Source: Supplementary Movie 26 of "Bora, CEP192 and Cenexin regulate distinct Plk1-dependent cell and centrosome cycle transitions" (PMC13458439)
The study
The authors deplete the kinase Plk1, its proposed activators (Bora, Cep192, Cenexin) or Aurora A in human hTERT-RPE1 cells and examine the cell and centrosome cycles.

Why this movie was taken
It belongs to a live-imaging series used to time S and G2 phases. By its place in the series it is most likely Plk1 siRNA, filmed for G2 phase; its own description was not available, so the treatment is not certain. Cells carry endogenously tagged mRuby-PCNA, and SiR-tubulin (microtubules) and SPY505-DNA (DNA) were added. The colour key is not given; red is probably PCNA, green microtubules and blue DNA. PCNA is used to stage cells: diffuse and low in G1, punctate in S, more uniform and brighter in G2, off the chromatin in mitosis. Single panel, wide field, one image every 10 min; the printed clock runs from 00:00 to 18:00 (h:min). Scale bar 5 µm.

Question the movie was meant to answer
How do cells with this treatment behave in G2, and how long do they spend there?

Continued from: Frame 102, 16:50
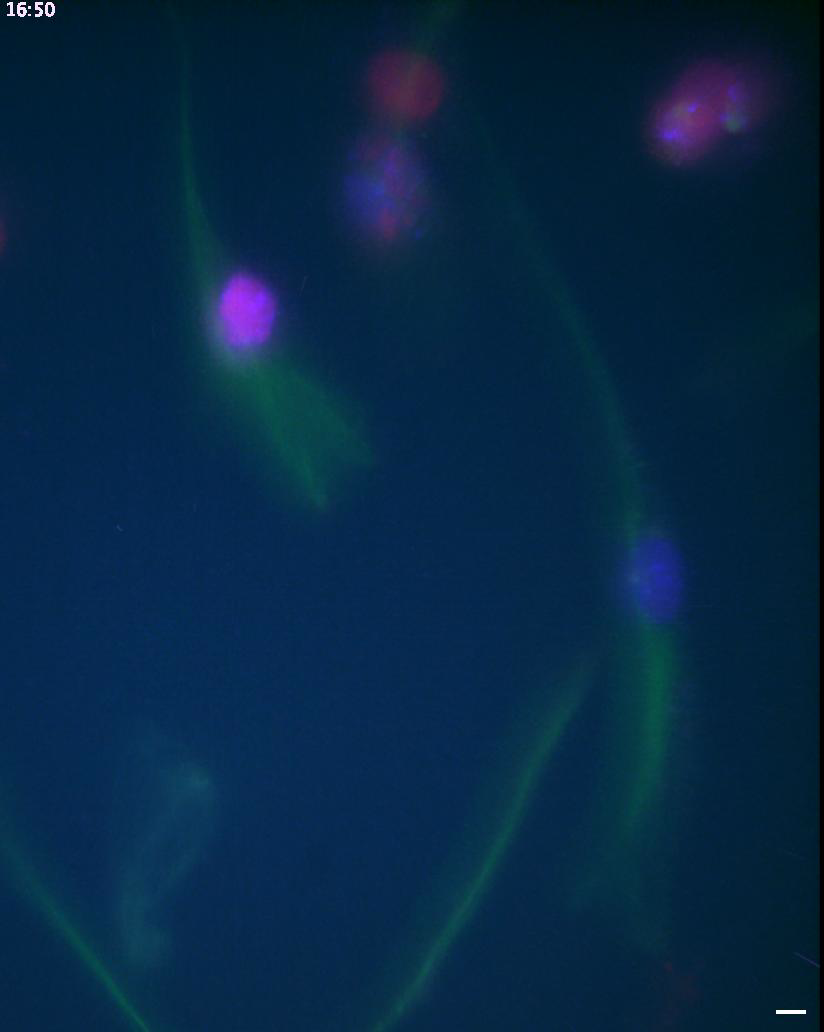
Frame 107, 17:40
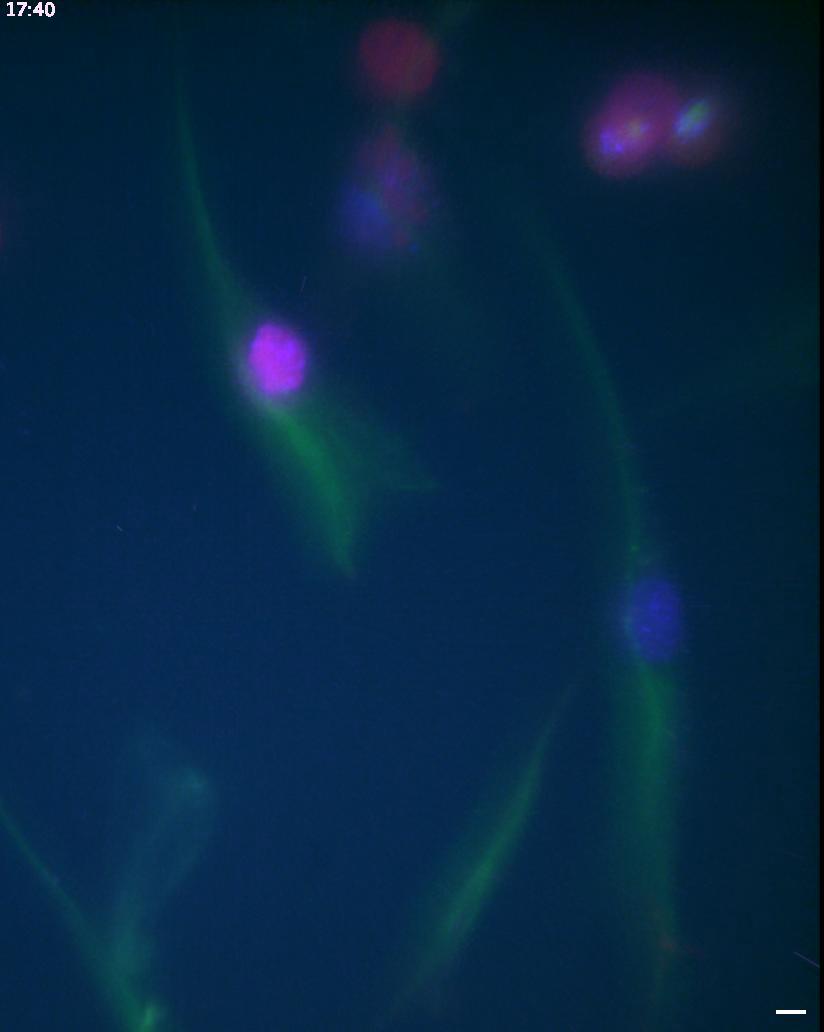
The upper-right cell now looks like two rounded bodies, and each has the signs of mitosis. A cleft sharpens between a larger and a smaller part by 17:40; PCNA fills both, off the chromatin, and each holds condensed DNA with its own tubulin focus. In the smaller body the DNA has gathered into a cluster around that focus, as chromosomes do on a compact or one-sided spindle. The DNA masses stay only about 10–12 µm apart, an hour after they became distinct. After a normal division, nuclei usually re-form and import PCNA within this time. A slow, unequal division or two adjacent mitotic cells therefore fit best, while apoptotic splitting remains possible.

The lobed cell, a little over four hours into G2, keeps bright, even nuclear PCNA and crawls about 9 µm. Its front stays forked, the main microtubule bundle longer than the side branch.

The first G2 nucleus, past 17 hours, remains smooth and PCNA-positive. The multilobed neighbour's DNA gathers to one side, away from its patchy PCNA, perhaps because it is dying or overlaps another nucleus. The low-PCNA cell migrates about 7 µm behind lengthening microtubules.

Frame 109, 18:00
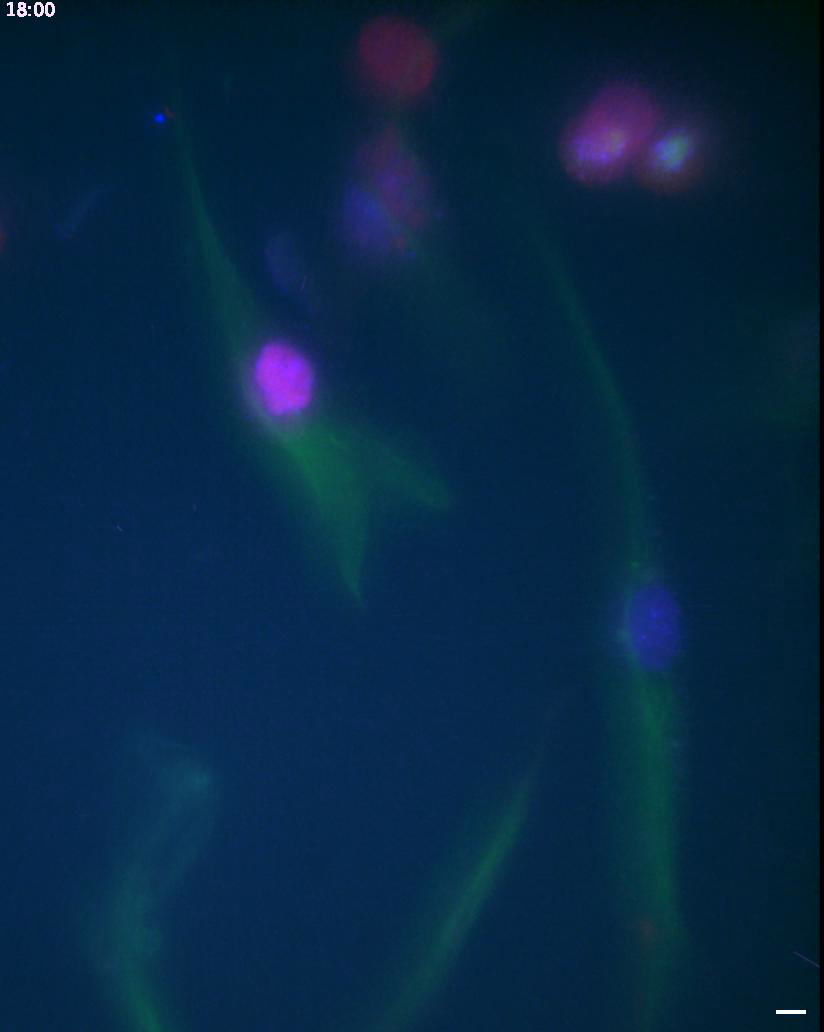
The movie ends with no cell followed from loss of PCNA foci having visibly entered mitosis, so its G2 times are only minimum values. The first G2 cell stays smooth and PCNA-positive more than 17 hours after its foci, about four times the RPE1 average. Slow Cdk1 activation after Plk1 loss would fit the wait, but its fading PCNA points toward withdrawal from the cycle.

The lobed cell, about four and a half hours into G2, keeps PCNA on uncondensed DNA and crawls about 3 µm. Both microtubule lobes lengthen, so its two fronts still compete.

The upper-right pair shifts and turns together while its DNA masses stay about 10–12 µm apart, favouring joined or adhering bodies over ongoing anaphase. Each keeps a tubulin focus with condensed DNA, and PCNA is still spread around it, so both still look mitotic; a faulty division, two arrested neighbours or death cannot be told apart.

The low-PCNA nucleus barely advances. A thin process at the lower left disappears by 18:00, probably as an off-field cell retracts its tail.

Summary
These RPE1 cells load PCNA clamps at replication sites during S phase and disperse them when copying ends; mitosis should follow once cyclin B–Cdk1 activity crosses its threshold. The first cell lost its last PCNA foci by about 00:20, probably starting G2. The central-lower cell followed at about 04:20–04:40, after its late-replicating patch faded, and the lobed cell at about 13:10–13:40. None visibly entered mitosis. Nuclear PCNA persisted while the cells migrated, and the lobed cell reversed polarity twice, around 06:00 and 14:00. The first cell stayed in interphase beyond 17 hours; the central-lower cell left undivided by about 13:40, after almost nine hours. Two more cells that ended S phase near 03:20 left within three to four hours. The cell at the top condensed its DNA at 00:20 and was still in mitosis without anaphase nearly four hours later. A rounded cell near the right edge acquired a spread, multilobed nucleus after about 01:30. The paired bodies seen from about 16:30 look mitotic but could be a failing division, two arrested cells or dying cells.

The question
The movie answers this only partly. Cells in apparent G2 keep diffuse nuclear PCNA and migrate instead of dividing. No G2 was seen from start to finish, so the times are minimum values: over 17 hours for the first cell (00:00, 05:20, 10:00, 12:10, 18:00), almost nine for the central-lower cell (05:20, 10:00, 12:10) and about four and a half for the lobed cell (13:40, 18:00). For comparison, the cell in the study's control G2 movie reaches metaphase about four hours after losing its foci, and RPE1 cells average about four hours elsewhere [PMC6423720]. The first two therefore show a prolonged G2 or cell-cycle exit; the lobed cell is still near normal. Plk1 inhibition delays or prevents mitotic entry with large cell-to-cell variation [PMC11962124], which fits. With few cells, an unconfirmed treatment and tracking across crowded moments, the movie cannot by itself attribute the delay to Plk1 loss.

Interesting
The first cell's total nuclear PCNA fell by about 40% between 04:00 and 13:10, while the central-lower cell lost only about 10% over nearly the same time, so bleaching alone does not explain it. Loss of mRuby-PCNA is an early mark of cell-cycle exit in RPE1 [PMC5464964], and these cells can exit from G2 through p21 after DNA damage [PMC5418196]. Confidence is moderate, because defocus could contribute. Reporters for cyclin B1 and p21 in the same cell would separate exit from a waiting G2.

The top cell built tubulin concentrations only about 5 µm apart that gave way to one dominant focus with chromosomes on one side (00:20–03:10). Some cells may enter mitosis under this treatment yet fail to keep a bipolar spindle. Confidence is moderate, since the spindle could be tilted; z-stacks with centrosome markers would test it.

The lobed cell built a new microtubule front before its nucleus followed, in probable S phase and again near the start of G2. Cytoskeletal polarity may steer the nucleus regardless of cell-cycle stage. The reversals are clear, the mechanism is not. Centrosome tracking and LINC-complex or dynein disruption, with controls, would test it.

